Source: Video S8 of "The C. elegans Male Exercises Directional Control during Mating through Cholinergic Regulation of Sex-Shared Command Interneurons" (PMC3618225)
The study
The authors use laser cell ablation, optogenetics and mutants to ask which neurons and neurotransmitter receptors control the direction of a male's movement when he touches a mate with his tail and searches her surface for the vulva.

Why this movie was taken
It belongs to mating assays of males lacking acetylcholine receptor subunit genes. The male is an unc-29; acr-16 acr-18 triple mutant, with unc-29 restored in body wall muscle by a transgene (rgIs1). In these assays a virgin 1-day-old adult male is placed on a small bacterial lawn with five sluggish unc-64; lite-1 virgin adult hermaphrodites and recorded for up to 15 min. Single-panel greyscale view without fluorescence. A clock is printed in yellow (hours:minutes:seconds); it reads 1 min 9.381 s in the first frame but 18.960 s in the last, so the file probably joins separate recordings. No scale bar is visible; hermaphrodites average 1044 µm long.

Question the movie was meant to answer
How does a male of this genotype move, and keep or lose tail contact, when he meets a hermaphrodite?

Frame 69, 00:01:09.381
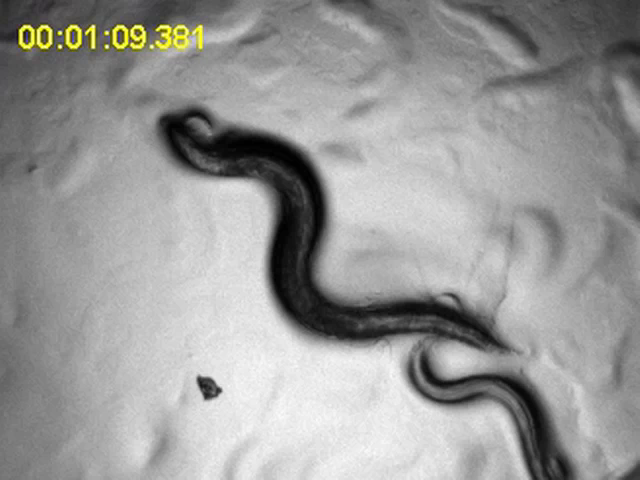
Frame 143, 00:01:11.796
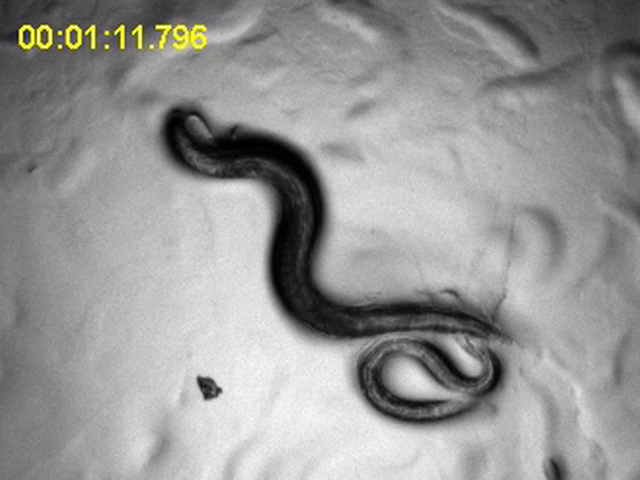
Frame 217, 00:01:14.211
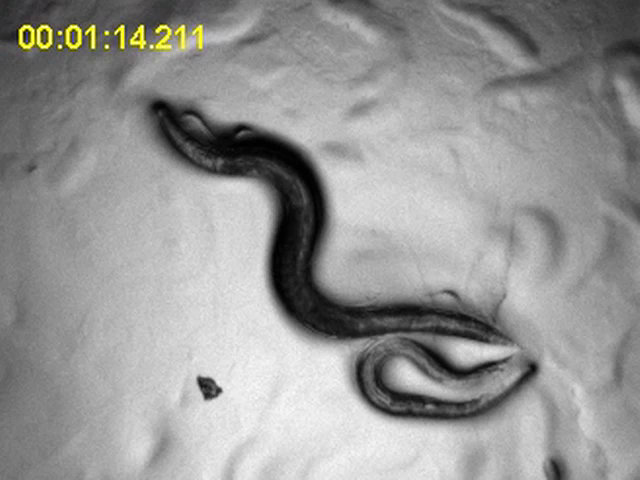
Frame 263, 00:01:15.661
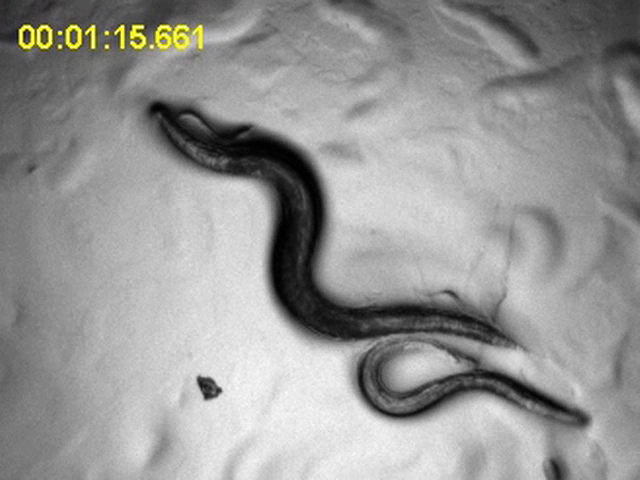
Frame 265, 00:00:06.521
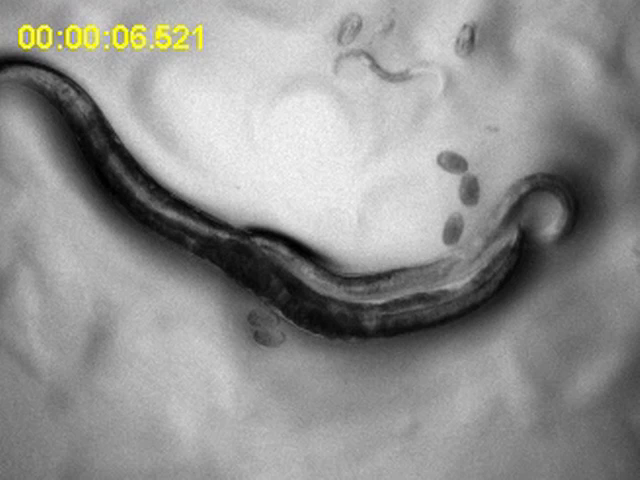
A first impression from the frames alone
The same genotype backs fast in one contact and slowly in the other, so backward drive looks erratic rather than uniformly low. Seen: in the first recording the male pulls his whole body tail-first into a coil within about 2 s (about 200 µm/s, taking her as about 1 mm). In the second recording he creeps at 20-30 µm/s, builds to 90-100 and then settles at about 60. Inference: if muscle output set the limit, fast backing should not occur, so missing muscle ACR-16 is unlikely to explain all of the slowness. The fast contact is also the one that fails. Possibly strong but poorly gated backing overshoots contact, while slow backing preserves it. These are two clips, possibly of two males.

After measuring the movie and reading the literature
Mutant male worm backs in fits and starts
In two clips of the same mutant type, a male worm's body is pulled backward fast in one and slowly in the other, but his tail slides along the mate at overlapping speeds in both, and the published range for this mutant already covers slow and fast backing.

What could not be tested comes first: there are two contacts in all, one per clip, possibly from two males. Nothing here shows a bimodal speed, a link between fast starts and lost contact, or a neural cause.

A male worm touching a mate with his tail should press it against her and back along her body. These males lack acetylcholine receptors thought to carry the touch signal to AVA, the backward command neuron. The first reader saw fast backing in one clip, slow backing in the other, and proposed erratic drive.

Body speeds do differ. In the first clip the head end is pulled in at about 270 um/s and coil texture moves at 130-177. In the second, the body moves at 15-37, reaches 81-103 and falls to 52-81 um/s. Magnification differs 1.4-fold and was allowed for.

Tail speeds differ little. With the same tracker the tail averages about 73 um/s (37-131) in the first clip and about 59 (18-100) in the second. The first is somewhat higher, but the ranges overlap. In the first clip the extra body goes into a growing loop. Scanning means tail travel, so the contrast is mostly between two phases of behaviour.

One result goes against calling the first clip normal. In the single wild-type contact the tail averages about 141 um/s, while its anterior body, 60-220, is comparable with the mutant's. Thus fast body movement is ordinary in contact, but mutant tail travel is slower in both contacts.

Overshoot is a poor account of the failure. The tail slows at the end of her body, the male is nearly still for about 0.6 s, then moves forward, and separation appears at about f201-235. An uncompleted turn is possible, as in unc-29 males, but untested. The trigger is off-camera.

The one contact with near-wild-type body speed argues against a hard muscle ceiling; a partial muscle effect stays open because unc-29; acr-16 males also scan slowly.

The paper's plot for this genotype already spans about 60-310 um/s and 0-100% contact response in 12 males, and its model allows a parallel route. Variable backing is described in other males, appears in the PVY-ablated movie, and speed varies even in the wild-type contact. What remains new is a body-versus-tail difference in one contact. I score it low.

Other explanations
1. Strong but poorly gated AVA drive overshoots contact (first reader). For: in 1 of 2 contacts fast body movement precedes failure. Against: the tail is below the wild-type speed, it slows before release, and the visible separation (about f201-235) comes 2 s or more after backing stopped, during forward movement. Contact was judged by eye. About 10%.
2. Muscle weakness from acr-16 loss (rgIs1 restores only unc-29). Against: 1 of 2 contacts shows body speed near wild type, so no hard ceiling on brief body movement. For: the tail is slow in 2 of 2 mutant contacts relative to the one wild-type contact, and unc-29; acr-16 males scan slowly (150 um/s). A partial contribution is not excluded. About 15% as main cause.
3. Free reversal before touch in clip 1: the trigger is off-camera in 1 of 1 start. Cannot be excluded, about 20% as the trigger; compatible with the best reading.
4. Magnification, caption or stage artefact: magnification differs 1.4-fold; stage shift was corrected. The body-speed difference survives. Under 5%.
5. Different males or substrate drag: not testable.

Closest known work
Nearest for this genotype: PMC3618225 (source, opened): wide published speed and response ranges; no instantaneous speed.
Nearest for the behaviour: PMC10837012 (opened): male backing prefers about 104 um/s but runs at double or much slower, in steady, 'rocking' and 'variable' forms, slowing near the mate's end. Same: variable backing. Differs: wild-type and serotonin-deficient males, no receptor mutants.
PMC2715377 (opened): unc-29, unc-38 and unc-63 males have trouble keeping the ventral tail on the mate and show missed, stutter, tip and sloppy turns. Resembles clip 1's end; no muscle rescue, no speeds.
PMC5780044 (opened): A motor neurons can drive reversal without premotor interneurons, AVA both inhibiting and potentiating; not mating.
The earlier unc-29; acr-16 study (ref. 37) was not found and not opened.
Left as new: only the body-versus-tail speed difference in one contact of this mutant.

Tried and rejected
Correction to my first report: I wrote that the male stops for a couple of seconds; he is nearly still for about 0.6 s (f133-151), then creeps forward while the tail stays near her end until about f201-235. I also called clip 1 ordinary for a contact response; that holds for the body, not the tail.
Cross-correlation under the caption gave false zero speeds and was discarded. Anterior-limb windows f85-101 are unreliable. Clip 2 f297-305 were excluded for stage movement; mid-body windows after f387 are invalid because the male bulges off the path; tail tracks after about f411 stick to static texture. One clip 1 seed gave up to 160 um/s. S1 scanning after about f400 was not measured (zoom). S2 speeds were not converted to um (camera moves). Overshoot as the cause of contact loss is disfavoured, not excluded.

